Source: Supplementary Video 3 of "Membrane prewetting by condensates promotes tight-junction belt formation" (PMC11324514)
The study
The authors grow MDCK-II (dog kidney epithelial) monolayers, disrupt their tight junctions by 18 h without calcium, then add calcium back (calcium switch) and follow how junctions reassemble. They ask what the scaffold protein ZO-1 and the apical polarity protein PATJ do in this process.

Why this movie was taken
It compares ZO-1 at single cell–cell interfaces in two tissues. Top panel: wild type (WT-Tissue). Bottom panel: ΔL27-PATJ, in which CRISPR–Cas9 deletion removed the N-terminal L27 domain of PATJ. Both express ZO-1 tagged at its endogenous locus with mNeon (mN-ZO-1), the only marker shown. Colour appears to code its intensity, from black (low) through red and yellow to white (high). Live fluorescence imaging; 50 frames, printed clock 0 to 66 min. Whether 0 min is the moment of calcium addition is not stated. Printed scale bar 5 µm (the caption says 1 µm).

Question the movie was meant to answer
How does the distribution of ZO-1 at a cell–cell interface change over time after the calcium switch, and does it differ between the two tissues?

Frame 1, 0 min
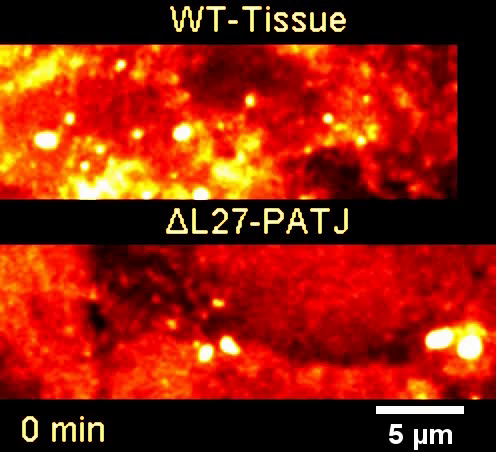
Neighbouring MDCK-II cells normally seal their apical borders with a tight-junction belt. ZO-1 scaffolds that belt on the cytoplasmic side, linking claudins, occludin and JAM-A to actin, and in other work it forms condensates at the membrane. Without calcium, E-cadherin adhesion fails and the belt comes apart; restoring calcium lets cells re-adhere and gather ZO-1 into a continuous line. PATJ is a multi-PDZ protein whose L27 domain pairs with that of PALS1, tying it to the Crumbs apical complex; PATJ without L27 cannot bind PALS1 (PMC10600057). The experiment therefore probes whether ZO-1 still spreads along the interface when that tie is cut.

Now neither tissue has a continuous junction. In wild type, mN-ZO-1 is spread through a patchy, probably cytoplasmic pool, with many puncta, mostly submicrometre with a few near 1 µm, scattered without a clear line. In ΔL27-PATJ, the pool is smoother and ZO-1 sits in two pairs of clusters, one pair about 1 µm and the other about 1.7 µm across, near the edge between brighter and dimmer regions that may be the cell–cell border. These clusters could be nascent junction sites or remnants that survived calcium removal. One interface per genotype, with unknown intensity scaling, cannot yet show a mutant effect.

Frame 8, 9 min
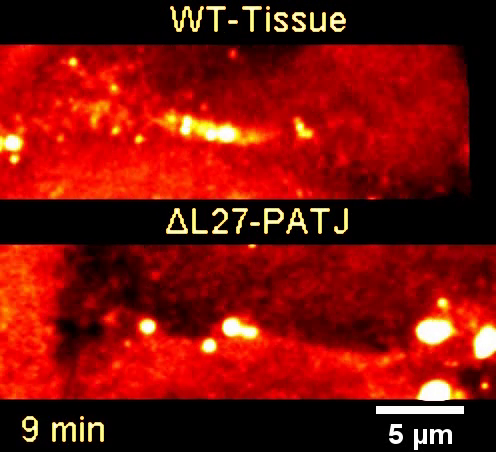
Wild-type cells are now gathering ZO-1 into a short stretch of nascent junction, while ΔL27-PATJ cells keep theirs in separate compact clusters. In wild type, puncta lined up within 1-2 min, and by 9 min they form a beaded strip about 6 µm long, with an isolated cluster further along the presumed interface. The surrounding patchy pool dims by about a quarter and smooths. Recruitment to re-forming contacts could contribute, but the mutant's pool dims by about a fifth without forming a line, so bleaching or focus probably explains much of it. Adhesion receptors probably concentrate ZO-1 at the contact, letting it bind neighbouring ZO-1 and actin and spread along the membrane.

In the mutant, clusters line the boundary between brighter and dimmer cells, strengthening the idea that this is the interface. A faint streak of ZO-1 there becomes a round spot by 8 min, and two large clusters, about 1.5-2 µm across, move apart without forming a line between them. ZO-1 can therefore still cluster without L27; poor spreading is a tentative reading, since a delay would look the same.

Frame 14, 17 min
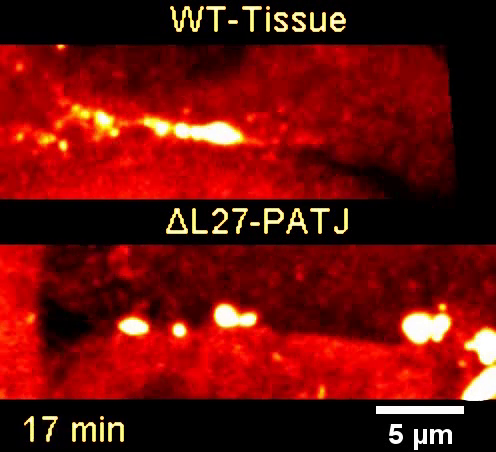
Wild-type cells are extending the nascent junction by joining ZO-1 clusters end to end. The strip first condenses, drawing into a small round cluster and a larger elongated one by 13-14 min. By 16-17 min the two are linked again, and loose puncta at one end have aligned into a beaded line, so ZO-1 now spans nearly 10 µm with one faint gap. Repeated contraction and reconnection suggests a mobile scaffold, probably pulled by actomyosin as contact spreads. Growth is one-sided: beyond the other end the isolated cluster vanishes by about 10 min, and a dark cleft opens, perhaps where the cells are not yet sealed.

In ΔL27-PATJ, clusters still grow and move along the boundary. One lengthens from about 1 to 1.7 µm, a smaller one shifts onto the border toward it, and a large one becomes two-lobed. Yet about 8 µm of boundary remains without a ZO-1 line, as expected if clustering persists but spreading is impaired, though delay remains possible.

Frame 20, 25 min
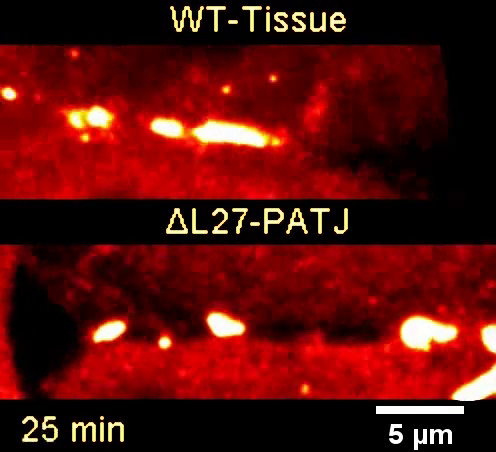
Wild-type cells are still remodelling the nascent junction, breaking it before extending it. The link seen at 17 min was transient: by 21 min ZO-1 had drawn into separate clusters. The largest then lengthened from about 2.5 to 4.5 µm between 21 and 25 min, with a faint tip reaching further toward the cleft, so growth is no longer one-sided. Loose puncta at the opposite end have condensed into a two-lobed cluster, leaving a gap of about 2 µm. Elongation along the interface suggests ZO-1 spreads on adhering membrane, probably with actomyosin tension.

In ΔL27-PATJ, ZO-1 clusters remain fluid enough to round up and rejoin: paired lobes merge into compact bodies, but none extends into a line. A wedge without cytoplasmic signal widens to about 4 µm where cells meet, so the cells are probably pulling apart at that corner, although a focus shift could contribute. The dark band along the bare boundary, already present at 0 min and fainter around 9-16 min, becomes distinct again, so it is weak evidence that cells are separating there. Poor contact could itself prevent ZO-1 spreading, so cause and effect remain unresolved.

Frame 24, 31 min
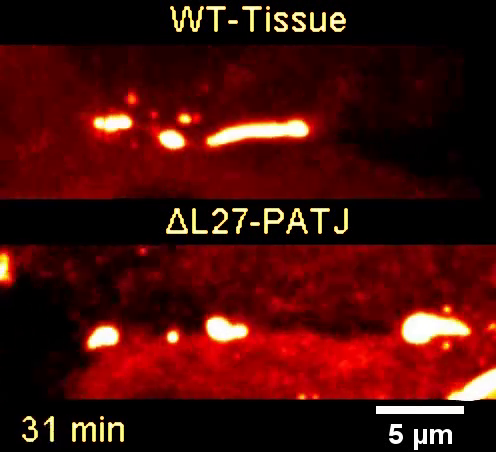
Wild-type cells are now reshaping ZO-1 into a thinner, longer junction strand. The main strip stretches from about 4.5 to nearly 6 µm while narrowing by roughly a quarter, so its lit area stays near 3.5 µm². Existing scaffold redistributing along the membrane is therefore enough to explain the change, and added ZO-1 is not evident, within the limits of saturation. The strand is not yet joined up: the middle cluster rounds and its gap to the strip widens to just over 1 µm, while the outer two-lobed cluster aligns with the interface and draws closer. Small puncta gather beside the gaps, perhaps supplying material. The surrounding pool dims by about 40% without the strand gaining area, while the mutant's pool dims far less, so focus or exposure is likelier than recruitment and could exaggerate the thinning.

In ΔL27-PATJ, ZO-1 clusters mostly hold position, leaving the central bare stretch at about 9 µm, and the wedge between cells widens further. The largest cluster does extend a tapering tail, to nearly 4 µm overall, but away from that stretch. Local elongation therefore remains possible without L27, so the defect looks more like limited spreading than an absolute block.

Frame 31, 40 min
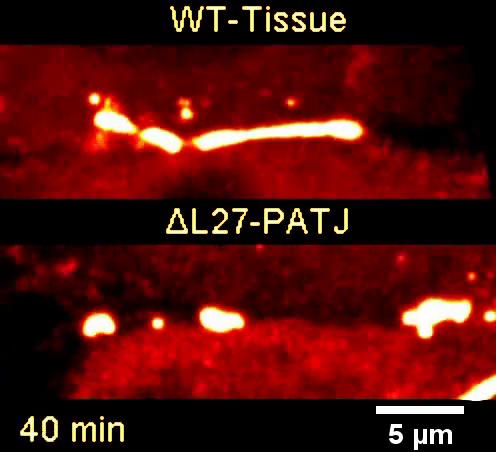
Wild-type cells are now zippering the junction together. The main ZO-1 strand lengthens from about 6 to nearly 10 µm, slowly until 35 min and then at roughly 0.6 µm/min. Most growth is toward the cleft, which narrows ahead of the tip, so new adhesion probably opens membrane for ZO-1 to occupy. The strand lengthens without thinning overall, its lit area rising from about 3.5 to over 6 µm², which suggests net ZO-1 gain as well as stretching, although the display is saturated. The middle cluster elongates along the interface, and faint signal now bridges both gaps, nearly linking about 15 µm. The surrounding pool brightens again after 35 min, as expected if its dip was mainly focus or exposure, and this accounts for some of the strand's apparent gain.

In ΔL27-PATJ, the largest ZO-1 cluster shifts material from its rounded body into its tail and becomes irregular, but stays about 4 µm long. The roughly 9 µm bare stretch persists. ZO-1 there remains mobile within clusters without spreading along the interface, making a brief delay less likely.

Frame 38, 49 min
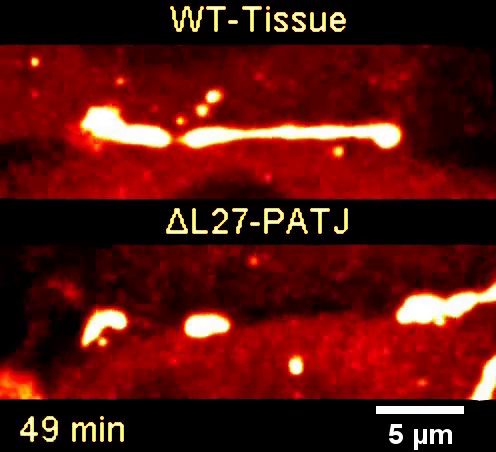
Wild-type cells are closing the last breaks in the junction. The outer and middle ZO-1 clusters fuse by about 45 min into a roughly 5 µm segment, separated from the main strand by a faintly bridged gap. That strand grows from about 9.6 to 12.5 µm, steadily at roughly 0.3 µm/min and mostly toward the cleft. Part of its middle thins behind a bulbous tip, so scaffold is being redistributed there, but its average width hardly changes and its lit area grows about as fast as its length, so ZO-1 is probably still being added. ZO-1 now nearly lines 18 µm.

In ΔL27-PATJ, the largest cluster joins neighbouring ZO-1 by 44-45 min into a strand of at least 6 µm, strengthening the evidence for local elongation. Yet it extends away from the bare stretch, which widens slightly to nearly 10 µm as the middle cluster drifts toward the corner. The cluster beside the wedge bends around the cell corner, and the small punctum on the border leaves its place to sit beside it without merging. A lobe on the largest cluster necks off by 44 min and probably becomes the punctum seen inside the brighter cell from 45 min, so ZO-1 can detach into the cytoplasm. Dim signal returns to the wedge, so its earlier widening was not steady cell separation; refocusing could contribute.

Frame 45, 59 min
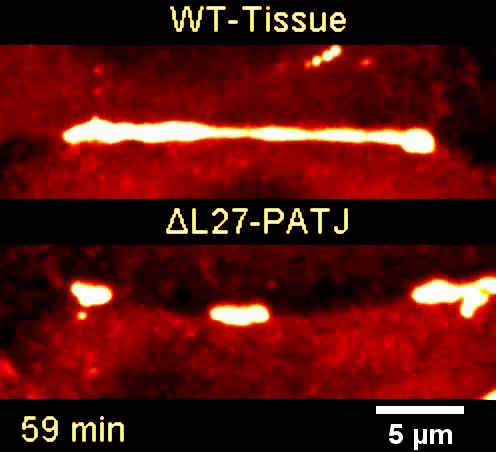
Wild-type cells have now joined their ZO-1 into one continuous strand. The middle of the main strand thins to a faint neck at 51-52 min and refills by 54 min, so the scaffold can still thin locally and recover. The last break narrows and closes between 54 and 56 min. The bulky outer end flattens into line, and the whole strand lengthens from about 18 to 21 µm, by roughly 2 µm at the cleft end and 1 µm at the other. Existing scaffold is probably spreading along fresh contact, with added ZO-1 hard to judge under saturation. Nearby puncta mostly move off into the cell rather than visibly joining, which weakens my suggestion that they supply the gaps. ZO-1 continuity alone does not show a working seal.

In ΔL27-PATJ, the middle cluster elongates from about 2.4 to 3.3 µm and shifts toward the largest one, shortening the long bare stretch from nearly 10 to about 8 µm. However, the gap behind it widens from about 3.4 to 5.7 µm, so net coverage barely improves. The corner cluster compacts and the largest cluster branches. The border bows while wild type's stays straight, perhaps reflecting uneven tension.

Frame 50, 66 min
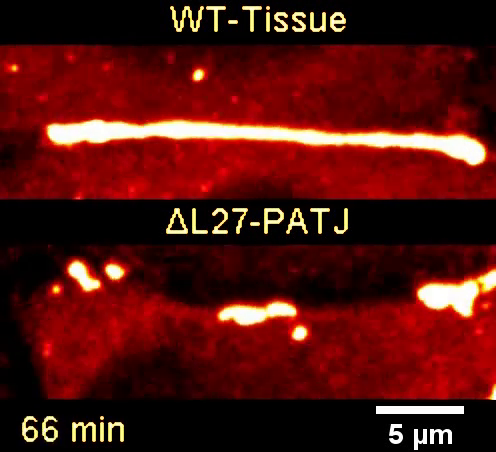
Wild-type cells are now extending a junction that is already continuous and evening it out. The ZO-1 strand grows steadily from about 21 to 25 µm, roughly 3 µm of it at the cleft end, as the cleft largely fills with cell signal. Its thin middle thickens at the same time while the surrounding pool stays steady, so spreading alone is unlikely and net ZO-1 addition is probable, within the limits of saturation. The advancing tip bends, perhaps toward a cell corner.

In ΔL27-PATJ, ZO-1 both elongates and fragments. The middle cluster grows from 3.3 to about 4.4 µm, shortening the long bare stretch to about 7 µm, and this time the gap behind it barely changes. The corner cluster bends and splits by 64-66 min, while the largest nearly loses its neighbouring strand. At 64 min a bud appears on the middle cluster as the punctum wandering inside the brighter cell disappears from view, and by 66 min a punctum lies just beside the cluster. The wandering punctum may have touched and left again, or a piece may have pinched off. Clustering therefore persists without L27, while stable coverage fails within 66 min. This fits PATJ–PALS1 coupling helping ZO-1 spread, but one interface cannot exclude slow assembly or poor adhesion.

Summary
Tight junctions form when re-adhering cells concentrate ZO-1 at their contact, where it binds junction receptors, other ZO-1 molecules and actin, as known from other work. Neither tissue had a continuous junction at 0 min. Wild-type cells aligned puncta into a beaded strip by 9-17 min, but it broke into separate clusters by 21 min. The main cluster then stretched into a strand, about 6 µm at 31 min and 12.5 µm at 49 min, mostly toward a cleft that closed ahead of it. Until 31 min redistribution alone could explain the stretching; from then on its lit area grew too, so ZO-1 was probably added. The last break closed at 54-56 min, and the strand reached about 25 µm at 66 min while its thin middle thickened. Lengths use the printed 5 µm bar; the caption's 1 µm would make the smallest puncta under 0.1 µm wide, below what ordinary light microscopy resolves.

ΔL27-PATJ cells also clustered ZO-1 along the cell border. Their clusters fused, grew tails, shed a lobe and split, but left bare membrane between them. The longest bare stretch widened from about 8 µm at 17 min to nearly 10 µm at 49 min, then shortened to 7 µm.

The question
In wild type, ZO-1 changes from scattered puncta (0 min) to a beaded strip (17 min), separate segments (31 min), a nearly closed line (49 min) and a continuous strand (66 min). In ΔL27-PATJ it goes from a few clusters (0 min) to larger, mobile ones that remain discontinuous (17-66 min). The movie clearly answers how ZO-1 changes at these two interfaces and that they differ. Alone it only partly answers whether the tissues differ, with one interface each, an uncertain calcium time and saturated intensity. The study's wider-field recording supports a tissue difference: most wild-type borders carry ZO-1 lines within about 20-35 min, while mutant ZO-1 is still mostly isolated patches at 91 min, so a delay of a few tens of minutes is unlikely. Other MDCK cells carrying PATJ without L27, which cannot bind PALS1, also have a disturbed ZO-1 belt, with signal left at tricellular corners (PMC10600057). L27 therefore seems needed for ZO-1 to spread rather than to cluster, but much slower assembly or poor adhesion remains possible.

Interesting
1. ΔL27-PATJ clusters fuse, and a lobe necks off the largest one at 41-45 min, while wild-type ZO-1 lies flat along the membrane. ZO-1 may stay liquid-like but wet the contact poorly without L27. In the study's two-colour wild-type recording, ZO-1 beads appear by about 3 min and a PATJ line follows from about 6 min as the beads join, so PATJ seems to arrive after clustering and during spreading. Moderately sure of the behaviour, unsure of the cause. FRAP would test fluidity, and imaging PALS1 and PATJ at strand tips in both genotypes would test whether they lead spreading.

2. The wild-type strand advances as the cleft ahead closes (31-66 min). Adhesion may set the pace, or ZO-1 may help close the cleft. The association is fairly clear but its direction is not. Imaging E-cadherin with ZO-1 in both genotypes would show which arrives first.

3. The mutant border bows between clusters by 66 min while wild type stays straight, and the largest mutant cluster joins a neighbouring strand (44-45 min), then nearly loses it. Uneven tension could bend the border and break the link. This is a guess. Laser cuts and mild myosin inhibition would test it.

